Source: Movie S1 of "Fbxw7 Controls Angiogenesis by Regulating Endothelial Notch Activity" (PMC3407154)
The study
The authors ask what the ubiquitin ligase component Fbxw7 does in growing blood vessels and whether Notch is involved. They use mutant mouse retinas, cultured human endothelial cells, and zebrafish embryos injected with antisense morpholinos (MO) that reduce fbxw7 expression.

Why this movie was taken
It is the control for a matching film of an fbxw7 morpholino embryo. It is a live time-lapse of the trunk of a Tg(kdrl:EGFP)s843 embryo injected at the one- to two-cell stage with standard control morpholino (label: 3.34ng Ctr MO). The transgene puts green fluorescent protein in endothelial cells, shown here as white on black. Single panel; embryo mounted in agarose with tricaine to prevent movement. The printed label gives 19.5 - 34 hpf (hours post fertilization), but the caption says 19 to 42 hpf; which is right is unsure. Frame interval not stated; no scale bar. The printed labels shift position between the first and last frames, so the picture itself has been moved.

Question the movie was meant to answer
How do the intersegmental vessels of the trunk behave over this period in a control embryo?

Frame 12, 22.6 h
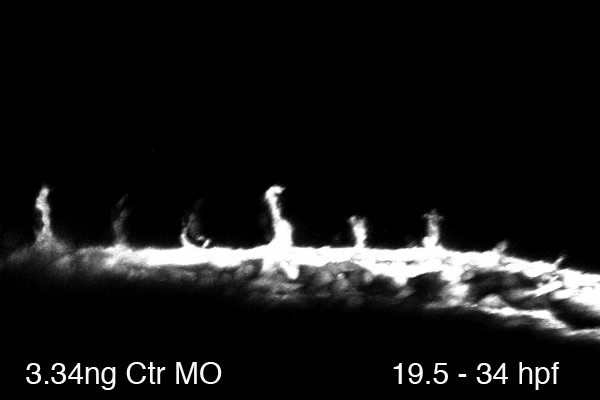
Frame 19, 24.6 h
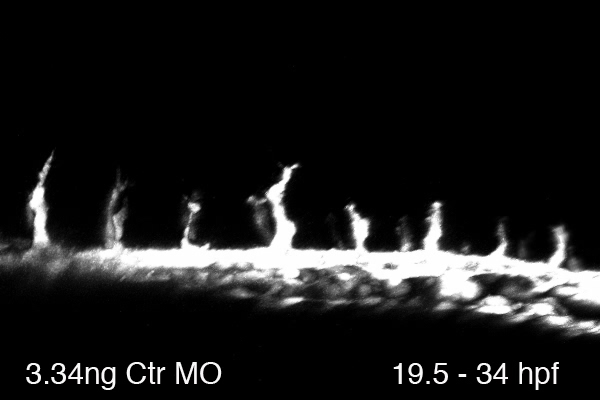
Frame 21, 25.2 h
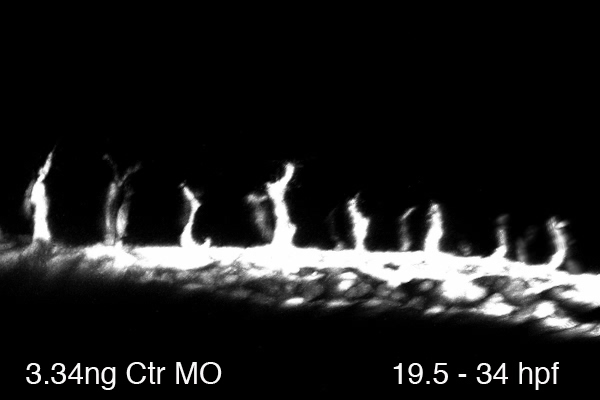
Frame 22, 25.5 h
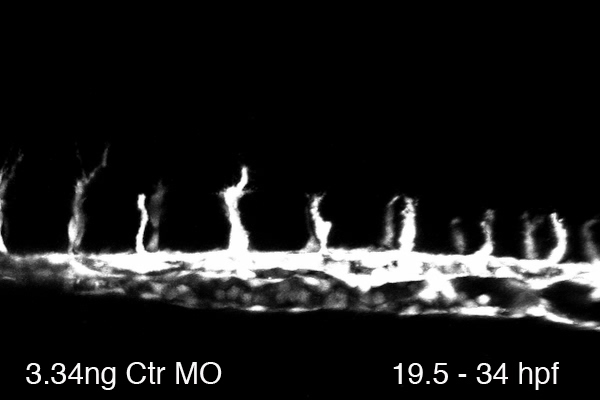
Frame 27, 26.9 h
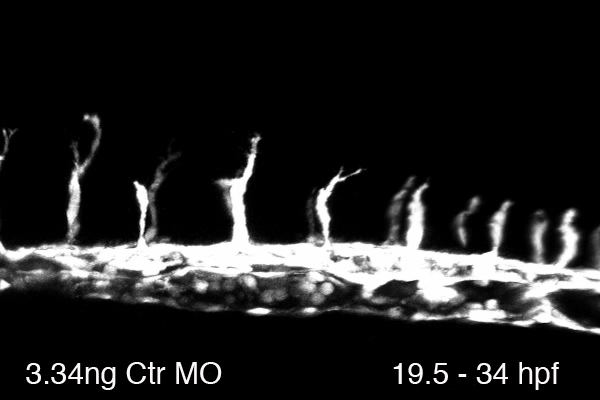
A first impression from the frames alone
Ventral endothelial prongs and bridges may line up with the dorsal sprouts. Seen: at about 22.3-23.2 h a bright prong points ventrally under the base of the brightest sprout. By 24.0 h a similar one lies under the next sprout, and a thick mass lies under the one after that. From 25.5 h bridges cross the forming vein close to tailward sprout bases, and at 26.9-27.2 h the aortic floor bulges beneath another base. Known: in zebrafish, cells also leave the axial cord ventrally to build the vein while dorsal sprouts form. Inference: if the alignment is real, a segmental cue or local depletion of aortic cells may pattern both directions, so dorsal and ventral sprouting would share sites. The notes treat ventral remodelling and dorsal sprouting separately. With so few segments, chance is possible.

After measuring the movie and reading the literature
Downward aorta bulges do not track upward sprouts
Bulges do form on the floor of the forming fish aorta while sprouts grow from its roof, but in these two films no more of them sit under sprouts than chance would give.

What could not be tested comes first: these are flattened pictures of one control and one morphant embryo, without depth, nuclear, venous or somite markers. Shared cause, cell identity and depth are therefore untested.

The trunk's endothelial cord becomes artery and vein. Sprouts leave its roof once per segment, and published work shows other cells leaving its floor towards the vein by about 22 hpf. The first reader saw floor prongs under roof sprouts and asked whether both share sites.

Some prongs are real, and 2 of the 5 named structures are under sprouts. Under the brightest sprout a thin rod appears by about frame 7-8 and rounds up, 3-11 pixels from the root in frames 10-17, where segments are about 70 pixels long. Late on, a floor bulge lies 3 pixels from a root in frame 28 and becomes a chain of round bodies, though focus in that half returned at the same step. The other three do not fit: no comparable prong under the next sprout, a mass centred about a third of a segment tailward in most frames, and a bridge that misses the roots.

Counting all detected floor peaks, eight of nine control frames have 0-2 of 5-8 near a root, with about 2 expected; frame 28 has 4 of 8 with 2.5 expected. The morphant has 1-4 of 7-9, with 2.4-3.3 expected. Including far-side sprouts gives no excess. Phases in the main depth band are also at chance.

Some measurements went the other way. In frames 27-28 the floor is deepest near the roots when the root pattern is slid along the vessel, and one shallow-band test in frame 27 reaches p=0.04 among many. Two morphant frames have 4 of 9 peaks near roots. The correlation test recovered added artificial prongs inconsistently. The phase test would find tight alignment, but would miss looser alignment about half the time. Loose or late patterning therefore remains possible, at about one in ten.

The ordinary account is that floor protrusions and roof sprouts occur in the same hours without detectable shared positions. The nearest opened paper reports normal dorsal sprouts when artery-vein segregation fails, which sits easily with independence but is not a test of position. The 2009 original was not open. The source paper's passages and its zebrafish figures 5, 6 and S4 do not report the alignment.

Seen: the prongs, their positions and the counts. Inferred: that attached prongs are vein-forming endothelial cells. Not supported: alignment beyond chance, and with it a shared cue or local depletion.

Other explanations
1. Loose or late segmental patterning of ventral exits, hidden by few segments: about 0.12. For: frames 27-28; fairly even control floor peaks near 289, 343, 398, 455, 541 px; 43-55% power only at 12 px jitter. Against: offsets differ in sign and size; no excess in the other frames; morphant floor is shallower at roots than between (20-24 against 25-28 px, threshold 150). 
2. Local depletion linking both directions at one site: about 0.03. For: one prong starts under a growing sprout. Against: 2 of 5 named structures are clearly off roots. No test of cell number was possible. 
3. Many of the protrusions are blood cells or overlap of structures at different depths: about 0.10 overall, higher (about 0.4) for the frame-28 round bodies. For: many dim round cells in the vein space, refocus at frames 27-28. Against: the first prong and the mass stay joined to the floor for many frames. This rival would also defeat the alignment claim.

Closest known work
PMC11441982 (opened at passages), nearest: zebrafish time-lapse from 20 hpf; cells sprout ventrally from the aortic primordium and segregate into the vein by 22 hpf; in akt mutants this fails while ISVs grow normally. Same: ventral exit in the same window. Differs: the passages read give no axial position relative to ISV roots. Left as new: only the alignment idea, which these films do not support. 
PMC2865998 (Herbert et al. 2009; attempted, not in the open collection): cited by the above for arterial-venous segregation by selective sprouting; whether it maps positions is unchecked. 
PMC6737902 (opened at passages): primary ISVs from the aorta, later secondary sprouts from the vein; a different, later process. 
PMC8863375 (opened at passages): somite maturation sets angioblast arrival at the midline; no ventral exit position in the passages read.

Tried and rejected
Phase at three depths and profile correlation (printout cut off in the deepest band for the morphant, whose counts were then obtained); floor depth with shifted root comb; count within 11 px for near-side and for both-side roots. None gives consistent alignment. Frames 27-28 are kept as an unexplained exception: favourable by comb and one shallow-band test, but the count test in frame 28 is 4 of 8 against 2.5 expected, saturation rises with time, and focus changes in the tail half. The field jump between frames 21 and 22 (difference 20.8) was handled by measuring each frame against its own roots. Root positions were picked by hand from detected peaks.

